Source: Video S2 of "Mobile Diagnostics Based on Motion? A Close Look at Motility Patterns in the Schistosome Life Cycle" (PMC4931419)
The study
The authors use computer vision to measure how life stages of the parasite Schistosoma mansoni, and two harmless model organisms, move, and ask whether motility could help diagnosis.

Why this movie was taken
It records miracidia, the ciliated larvae released when eggs meet water. Eggs isolated from experimentally infected mice were suspended in water, in a droplet under a coverslip on a slide. Single panel, low-magnification greyscale (phase contrast microscopy), no stain or fluorescence; digitized from VHS tape. Coloured lines, small circles and numbered boxes are software overlays: each number is one track ID, and colours only separate tracks. The paper mentions an air bubble in this preparation, but nothing in the frames is labelled, so the large dark curved line and the small round objects are not identified. Recording rate is stated as 15.63 frames per second; playback timing of this file is uncertain and no clock is printed. No scale bar; the authors took 100 µm (estimated miracidium size) as 15.9 pixels.

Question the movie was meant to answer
What paths do miracidia follow in water, how fast do they move, and how does their direction vary?

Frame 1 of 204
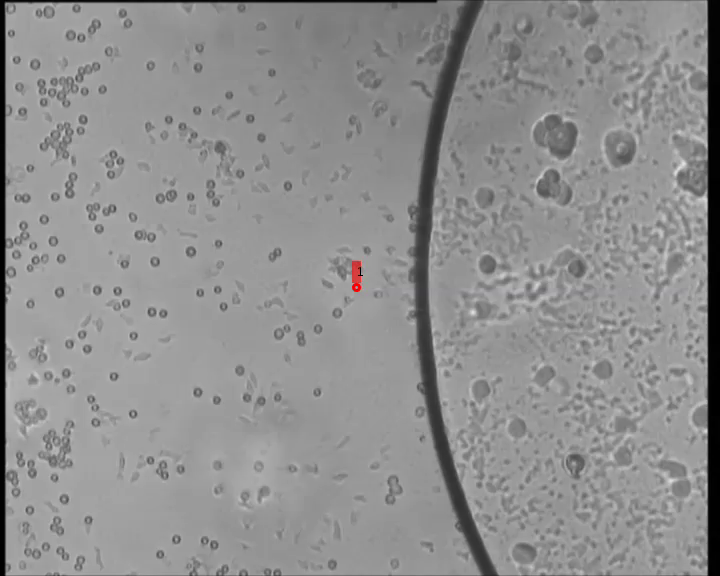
The system is a free-swimming *Schistosoma mansoni* larva, the miracidium, in a thin film of water. In known biology, the egg hatches when it passes from salty host tissue into dilute fresh water, helped by warmth and light. The larva that emerges is covered in ciliated epidermal plates, whose coordinated beating drives it forward, usually while it rotates about its long axis. Its muscles and nervous system let it bend and steer. It does not feed, so stored glycogen gives it only hours to find and penetrate a *Biomphalaria* snail, and its swimming path is in effect its search strategy. The experiment asks how fast larvae swim, and whether they hold a heading or keep turning, when confined under a coverslip without a snail.

At this moment the tracker has marked one candidate larva, in the open fluid beside a small clump of material, with no path yet behind it. A single frame cannot show whether it is swimming. Around it lie many round objects and pale irregular flakes, some probably debris from the egg isolation, though none can be identified by shape at this magnification. The dark curved boundary may be the edge of the reported air bubble, and could prove to be a barrier that makes larvae turn. Sustained, self-directed movement will be the best evidence of living miracidia.

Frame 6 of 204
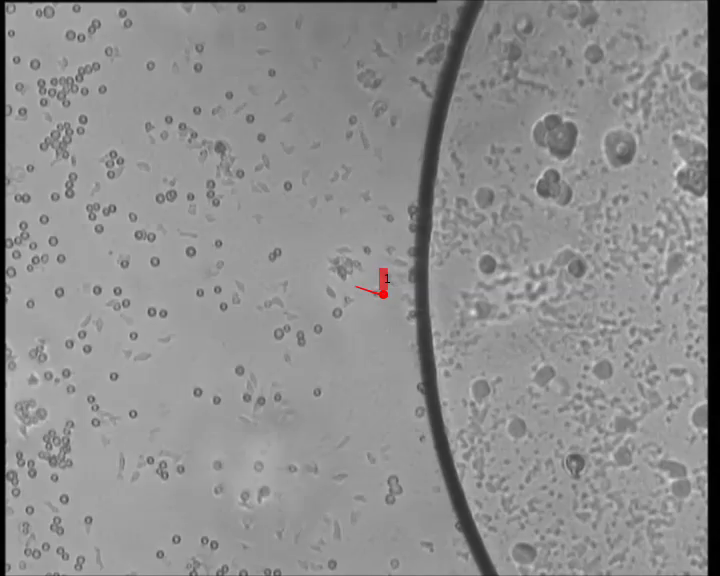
At least two larvae are probably already swimming, but not the tracked candidate. Two untracked, slender bodies in the upper part of the fluid each glide forward along their own long axis: one, beside a round object, advances most of a body length, and another, farther from the boundary, slightly less. The first is roughly 0.13 mm long and a third as wide on the stated calibration, which fits a miracidium. Movement along the body axis, past flakes and round objects that hold their places, is what ciliary propulsion would produce and bulk flow would not.

Two other untracked bodies change posture: a slender one below the clump pivots on the spot, and the free tip of a bent strand at the boundary straightens. They may be larvae bending or turning without yet making headway.

Candidate 1's marker stays put, covers nearly two body lengths in a single frame step, then barely moves. It leaves empty fluid behind and lands beside a small pale object that was there from the start, so the tracker has probably jumped to stationary debris. A real dart followed by a pause remains possible, but this step cannot give a swimming speed.

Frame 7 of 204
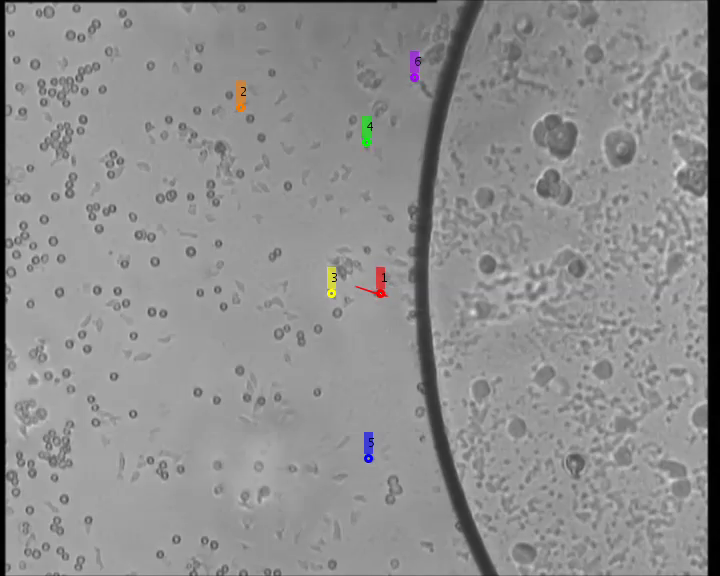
The larvae did not visibly change their behaviour in this single frame step. Five new tracks start together, which probably reflects how the software begins tracking rather than larvae hatching or arriving. Tracks 2 and 4 land on the two slender bodies that were already gliding along their own axes, so these probable miracidia can now be followed. If their cilia keep beating, they should build continuous paths while their neighbours stay put.

Track 3 picks up the slender body that had been pivoting below the clump, and track 6 the tip of the bent strand that had just straightened. Both had changed posture without travelling, so they could be slow larvae or loose debris being nudged. Track 5 sits on or beside a small pale body farther along the boundary and is the weakest of the new candidates. Candidate 1 shifts back only slightly, more like jitter around a stationary object than a turn by a swimming larva, which adds to the doubt about its earlier jump. Surrounding objects hold their places, so there is no sign of bulk flow.

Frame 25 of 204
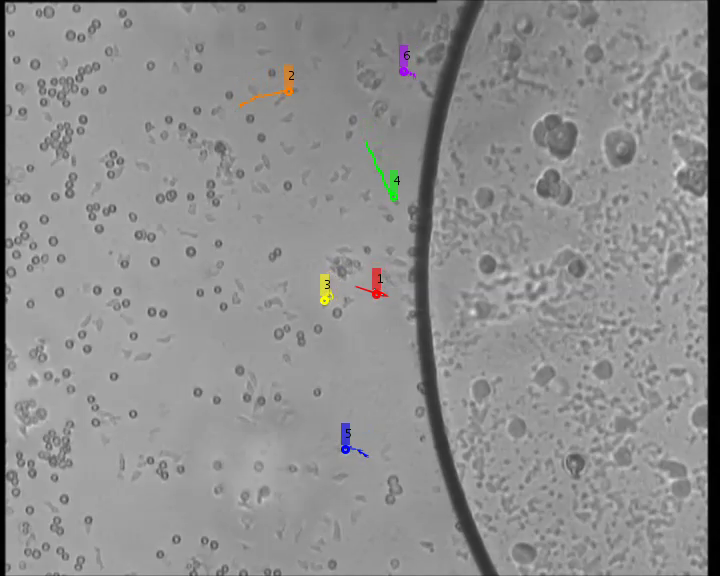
At least two tracked bodies are now actively swimming, so they are probably live miracidia driven by ciliary beating. Candidate 4 glides nearly four body lengths along an almost straight path that slants toward the curved boundary, at a fairly even pace of about 0.3 mm/s on the stated calibration. Candidate 2 covers just over three, bending its heading gradually before going on. That could be a small steering correction by its body muscles or cilia, or a tracking error.

Candidate 5 moves about half as far, away from the boundary, and candidate 6 creeps a shorter way in a similar direction, separating from the strand it started beside. These headings differ from those of 2 and 4, while the surrounding round objects and pale flakes stay put, so the larvae are not riding a current. The slower ones may have weaker propulsion or drag against the glass, though the frames cannot tell which.

Candidate 3 only meanders locally, and candidate 1 still jitters in place, which strengthens the case that its early jump was a tracking error.

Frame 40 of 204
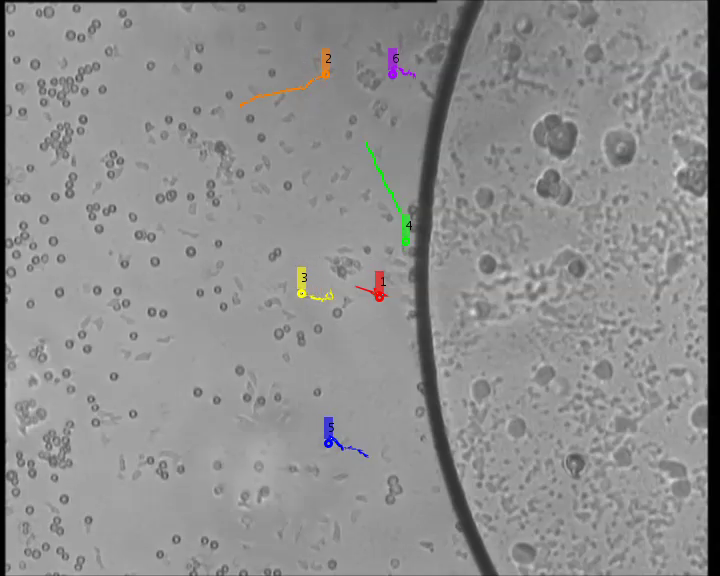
Candidate 4 keeps swimming but now meets the curved boundary. Its heading swings from slanting toward the edge to running nearly alongside it, and it almost stalls at the end. The barrier is probably deflecting it, through contact or added drag on its cilia, though active steering could look the same.

Candidate 2 alternates slow stretches with quick advances and bends farther from its first line. Ciliary thrust or steering may be varying, but marker slips could add to the unevenness. If the stated frame rate and scale apply here, both average about 0.3 mm/s, well below the 2.2–2.4 mm/s measured for freshly hatched *S. mansoni* miracidia [PMC3040701].

Candidate 3 now makes sustained progress away from the boundary, so it no longer just meanders. Candidates 5 and 6 creep the same general way. A shared heading could suggest gentle drift, but the untracked pale flakes close to their paths stay where they are, so weak swimming is the likelier explanation for all three. Candidate 1 still jitters in place.

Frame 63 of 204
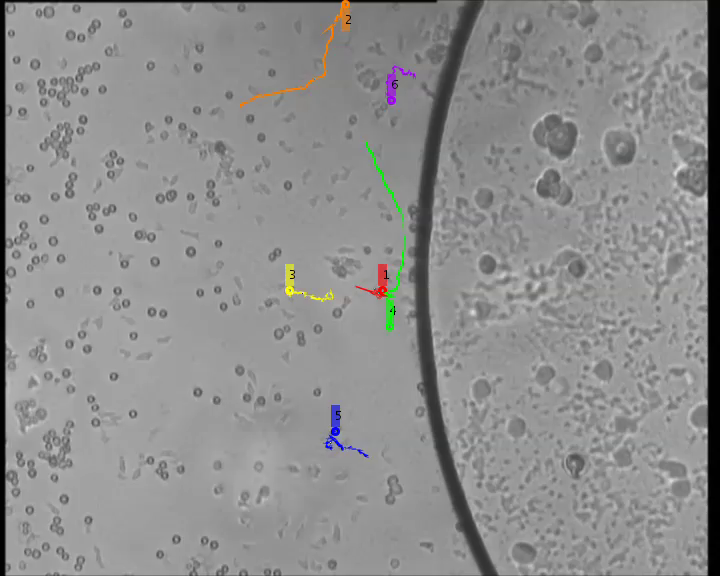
Candidate 4 escapes the boundary, so its near-stall was only a brief pause. It runs alongside the edge at a fairly even pace, then bends gradually away into open fluid. Turning farther than the wall required suggests that its cilia and body muscles are steering it, though rebound from contact could start the same curve. A small sideways kink as it passes candidate 1 may be an encounter or a marker pulled toward that object, which itself still only jitters. Its speed is now roughly 0.4 mm/s on the stated calibration, faster than on its approach.

Candidate 2 slows to about 0.1 mm/s, turns through some 70 degrees, then speeds up and swims to the edge of the view. Only a small stationary flake lies within a body length of the turn, so larvae probably can also change heading without a wall, although brushing that flake could have helped. The short spur on its path looks like a tracking slip.

The slower three now diverge: 6 turns to move roughly parallel to the boundary, 5 lingers and reverses the other way, and 3 creeps on before almost stopping. Diverging paths among unmoving flakes argue against shared drift; weak swimming fits better, though marker jumps remain possible.

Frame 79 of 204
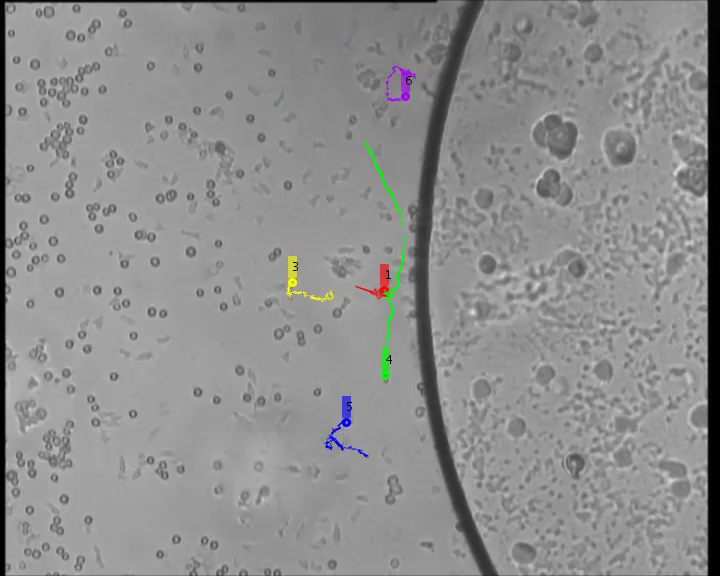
Candidate 4 keeps swimming and now holds an almost straight course, drawing steadily farther from the boundary. Its turn off the wall has ended rather than becoming a circle, so its ciliary thrust is probably well balanced. It covers about three body lengths fairly evenly at roughly 0.3 mm/s on the stated calibration, slower than its run along the edge.

Candidate 6 swings round toward the boundary and then begins to head back along it, so its path nearly closes a loop about two body lengths across. Turning repeatedly the same way suggests a weak swimmer with lopsided thrust or a bent body; flakes beside the loop do not circulate, which argues against an eddy.

Candidate 3 makes a sharp turn, moves briefly, then almost stops, while 5 continues its reversed course. Both move partly opposite to candidate 4, while nearby flakes stay put, so each is probably moving on its own, if weakly.

Candidate 2's track ends at the edge of view, probably because the larva swam out. Candidate 1 still only jitters.

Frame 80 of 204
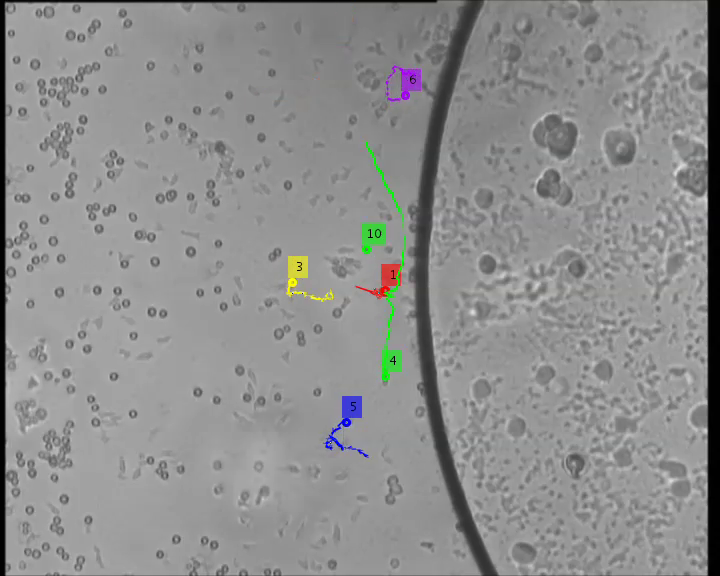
The larvae show no clear change in swimming over this single step. Candidate 4 keeps its heading but barely advances, less than its recent average would predict. One step is too short to tell a pause in ciliary thrust from uneven marker or video timing, so it does not count as a stall. A small dark body still sits just ahead of its marker, so the tracker is probably lagging slightly behind the swimming larva. Candidates 1, 3, 5 and 6 essentially hold their places.

A new track, 10, begins near the pale clump, on a small dark body that was already there one frame earlier. The software has therefore picked up an existing object, and nothing here shows a larva hatching. It could be a miracidium that has only now met the tracking criteria, or debris. A smooth, sustained path past its stationary neighbours would favour a living larva.

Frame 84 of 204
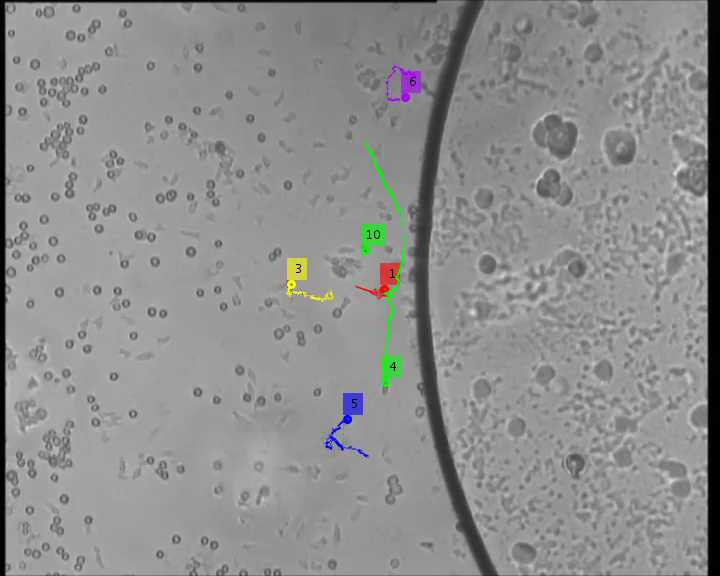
Candidate 4, the most convincing miracidium here, keeps swimming straight but covers less than half a body length over these four steps. That is roughly 0.15 mm/s on the stated calibration, about half its recent average. The dark body ahead of the marker advances with it, so tracker lag alone does not explain the slowing. Its ciliary thrust may have dropped briefly, or drag against the glass may have risen. The steps are uneven, however, and the interval is too short to rule out irregular video timing.

Candidate 5 creeps the opposite way, about a quarter of a body length. These opposing headings, among flakes that do not move, argue against a current carrying either. Candidates 3 and 6 shift by barely more than marker jitter, while candidate 1 again only jitters.

Candidate 10 stays essentially in place beside the clump. It has not yet shown self-propulsion, so it may be debris or a resting larva.

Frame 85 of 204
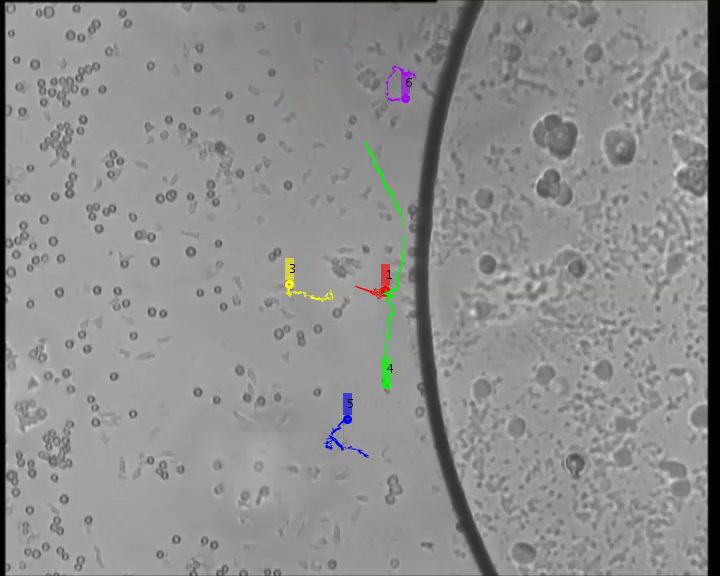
The larvae show no clear change in swimming over this single step. Candidate 4's marker advances by only about a tenth of a body length along its heading, while the front of the dark body just ahead of it hardly moves. The marker is mostly catching up with the larva, so this step cannot show whether its ciliary thrust is still reduced. Candidates 1, 3, 5 and 6 move no more than their usual jitter.

Track 10 ends, but the small dark body it marked is still in the same place beside the clump, so no larva swam away, died or burst there. The software probably dropped the track because the object did not move enough to be followed. That makes debris or another inert particle more likely than a swimming miracidium, although a resting larva would look the same over so few frames.

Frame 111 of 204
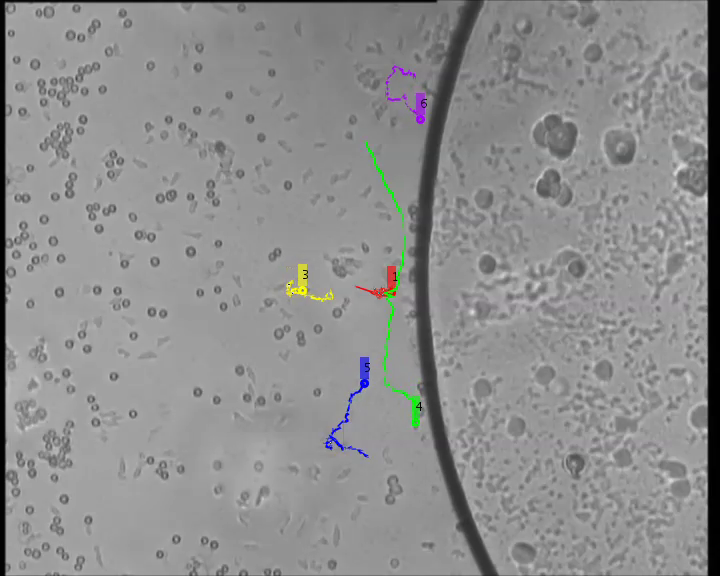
Candidate 4 makes a near-stop, turns and then recovers speed, so its earlier slowing was probably real and part of a manoeuvre. It hardly advances at first, at about 0.1 mm/s on the stated calibration, then swings sharply toward the curved boundary while still more than two body lengths away, and turns again to run alongside it. With no visible contact at the first turn, active steering by body bending or altered ciliary beat is likely. The second turn, within about a body length of the edge, may be wall deflection. By the end it is back near 0.3 mm/s.

Candidate 5 travels between two and three body lengths the opposite way along the boundary, strengthening the case for weak swimming. Candidate 6 leaves its loop and heads for the edge, which weakens my lopsided-thrust explanation. Candidate 3 partly doubles back.

All five, including candidate 1 slightly, come nearer the boundary. Flow toward the edge would do this, but the untracked flakes around them are not carried along, and 4 and 5 run opposite ways beside it, so independent movement is more likely.

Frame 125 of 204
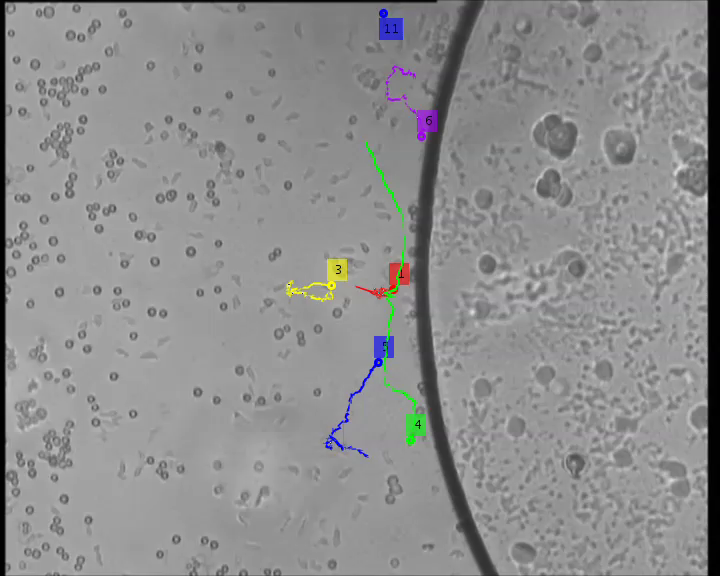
Candidate 3 now behaves more like a live miracidium, making its most sustained run so far. It glides smoothly toward the boundary for about two body lengths, averaging just over 0.2 mm/s on the stated calibration, and returns close to where its track began. It has therefore traced a long, narrow loop, so continuous swimming need not carry a larva far. Ciliary thrust probably drives the run, since flakes beside its path stay still.

Candidate 4 does not keep the speed it had just regained: it advances just over one body length beside the edge, then almost stops. Drag near the wall or a pause in ciliary thrust could explain this. Candidate 5 holds its course steadily for about one and a half body lengths. Candidate 6 turns at the edge and creeps alongside it, consistent with wall deflection.

The shared shift toward the boundary does not persist in 4 and 6, which further weakens any flow explanation. Candidate 1 barely moves. Track 11 has just started, at the edge of view, with no path to judge.

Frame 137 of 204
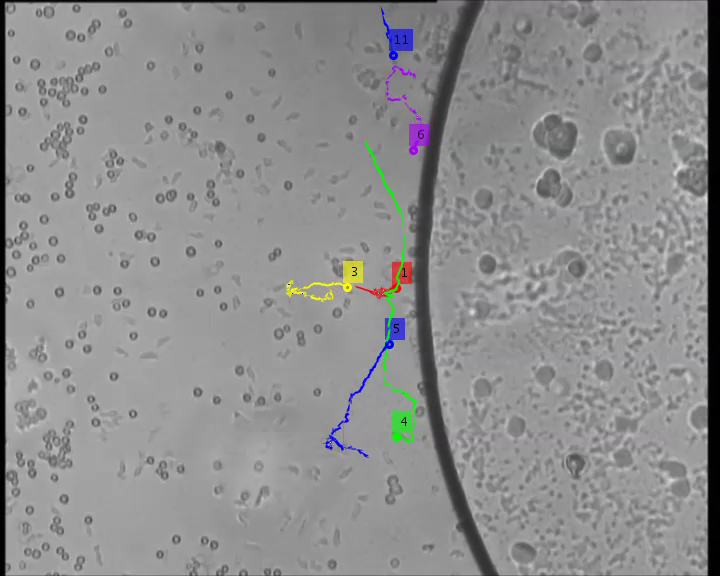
Candidate 11 now behaves like a live miracidium. It swims inward from the edge of the view on a nearly straight course, covering just under three body lengths at roughly 0.35 mm/s on the stated calibration. Its advance is uneven, so its ciliary thrust may vary, though uneven marker or video timing could look the same. It could be a newcomer or a larva that left earlier.

Candidate 4 lingers beside the boundary, then turns away by about a body length. Most of that shift comes at the end, so it may be active steering or partly a marker slip. Candidate 6 creeps along the edge and slightly away from it, while 5 continues steadily the opposite way.

Candidate 3 glides on past its starting area toward the boundary, more slowly than before, so the narrow loop I described did not mark a confined path. These differing headings, among flakes that hold their places, fit independent swimming better than a current. Candidate 1 shifts only slightly.

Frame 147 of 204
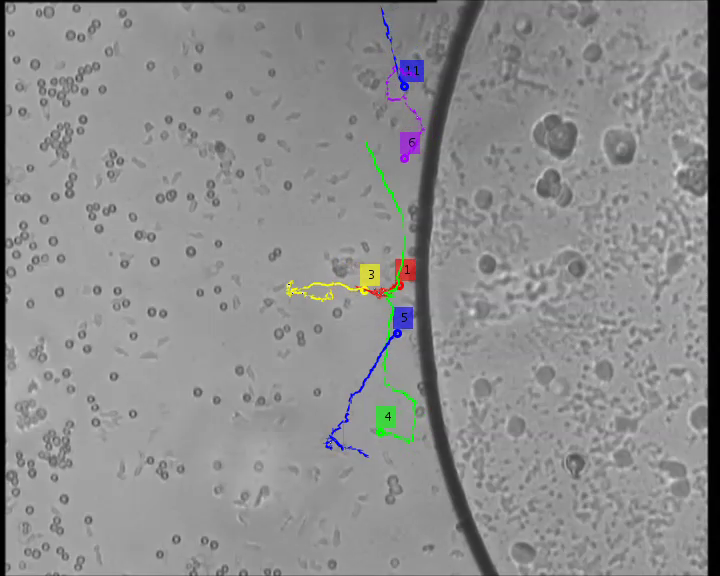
Candidate 11 keeps swimming steadily, which strengthens the case that it is a live miracidium. It covers about two body lengths on almost the same straight course, close to 0.3 mm/s on the stated calibration, so its ciliary thrust is probably sustained and well balanced.

Candidate 4 moves slowly but continuously away from the boundary, by about one body length. That smooth progress makes a real turn more likely than the marker slip I considered. At under 0.2 mm/s, the larva may be recovering from drag near the edge or beating its cilia less effectively. Candidate 6 also leaves the edge, on a slanting path, as expected after wall deflection.

Candidates 3 and 5 instead approach the boundary, 3 by about a body length and 5 by slightly less and more slowly than before. Opposing courses among flakes that stay put argue against any current carrying these slow bodies. Candidate 1 needs correcting: its small shifts have added up to about a body length of creep toward the boundary, so it is no longer purely jittering. Neighbouring flakes show no such creep, but the crowded overlays hide its body, so marker slip could explain it.

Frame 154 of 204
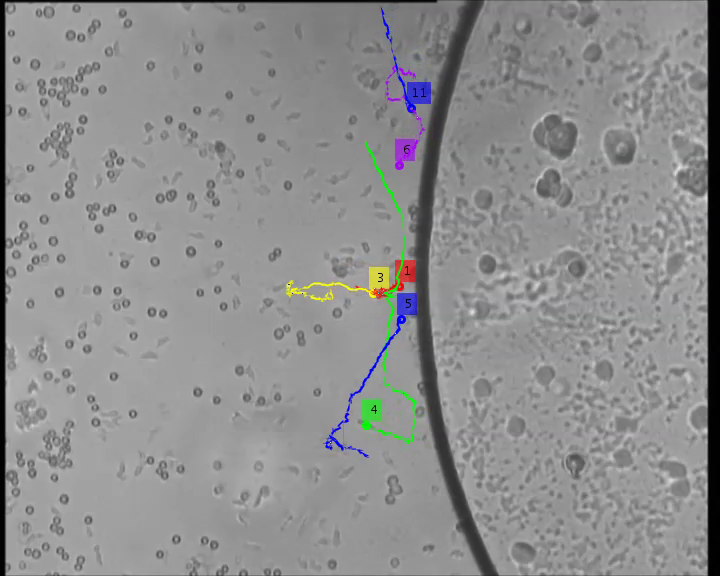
Candidate 4 keeps retreating from the boundary and picks up only slightly. It moves about one body length on almost the same heading, at just over 0.2 mm/s on the stated calibration, so its ciliary thrust or the drag on it has changed little since it left the edge. Candidate 11 holds its pace at a little over 0.3 mm/s and still keeps nearly the same course. Its steps are uneven, but marker or video timing could cause that.

Candidate 5 also picks up slightly and bends from slanting toward the boundary to running more nearly alongside it, about a body length away. It may be steering, or feeling fluid drag near the wall before contact.

Candidates 3 and 6 creep under a body length in opposite directions, 3 toward the edge and 6 away. Candidate 1 stops creeping even as 3 and 5 close in on it. That fits a resting larva or debris, and argues against a steady current through this area.

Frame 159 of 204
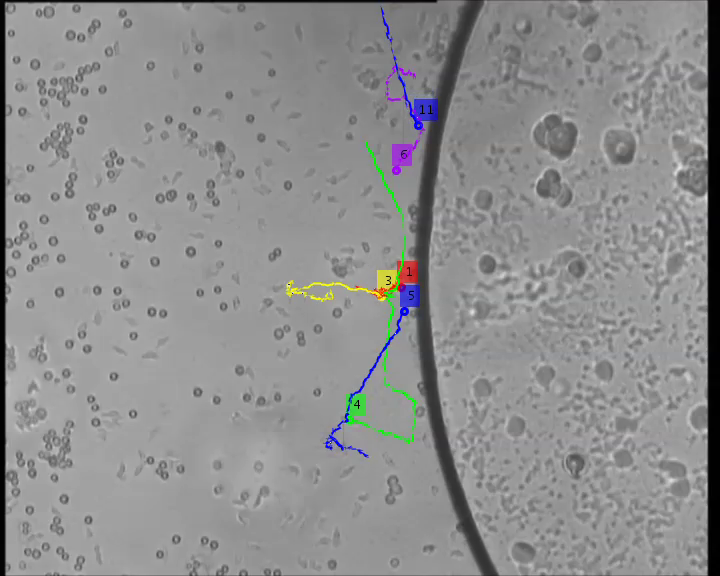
Candidate 4 continues its retreat from the boundary, swimming about one body length on the same straight heading, so its cilia are probably delivering steady, balanced thrust. It averages roughly 0.3 mm/s on the stated calibration, a little faster than before. It also reaches candidate 5's old path without turning.

Candidate 11 swims slightly faster, at about 0.4 mm/s, and has come to within about two-thirds of a body length of the boundary without deflecting. More than half its advance comes in the last two steps, so this could be a burst of thrust or a marker catching up. Unlike candidate 4 earlier, it has not turned well before the edge, so an early turn is not a consistent response here.

Candidate 5 moves about half a body length alongside the edge, then pauses, perhaps from near-wall drag or weaker beating. Candidate 3 creeps a similar distance toward the edge, candidate 6 slightly less away from it, and candidate 1 stays nearly still.

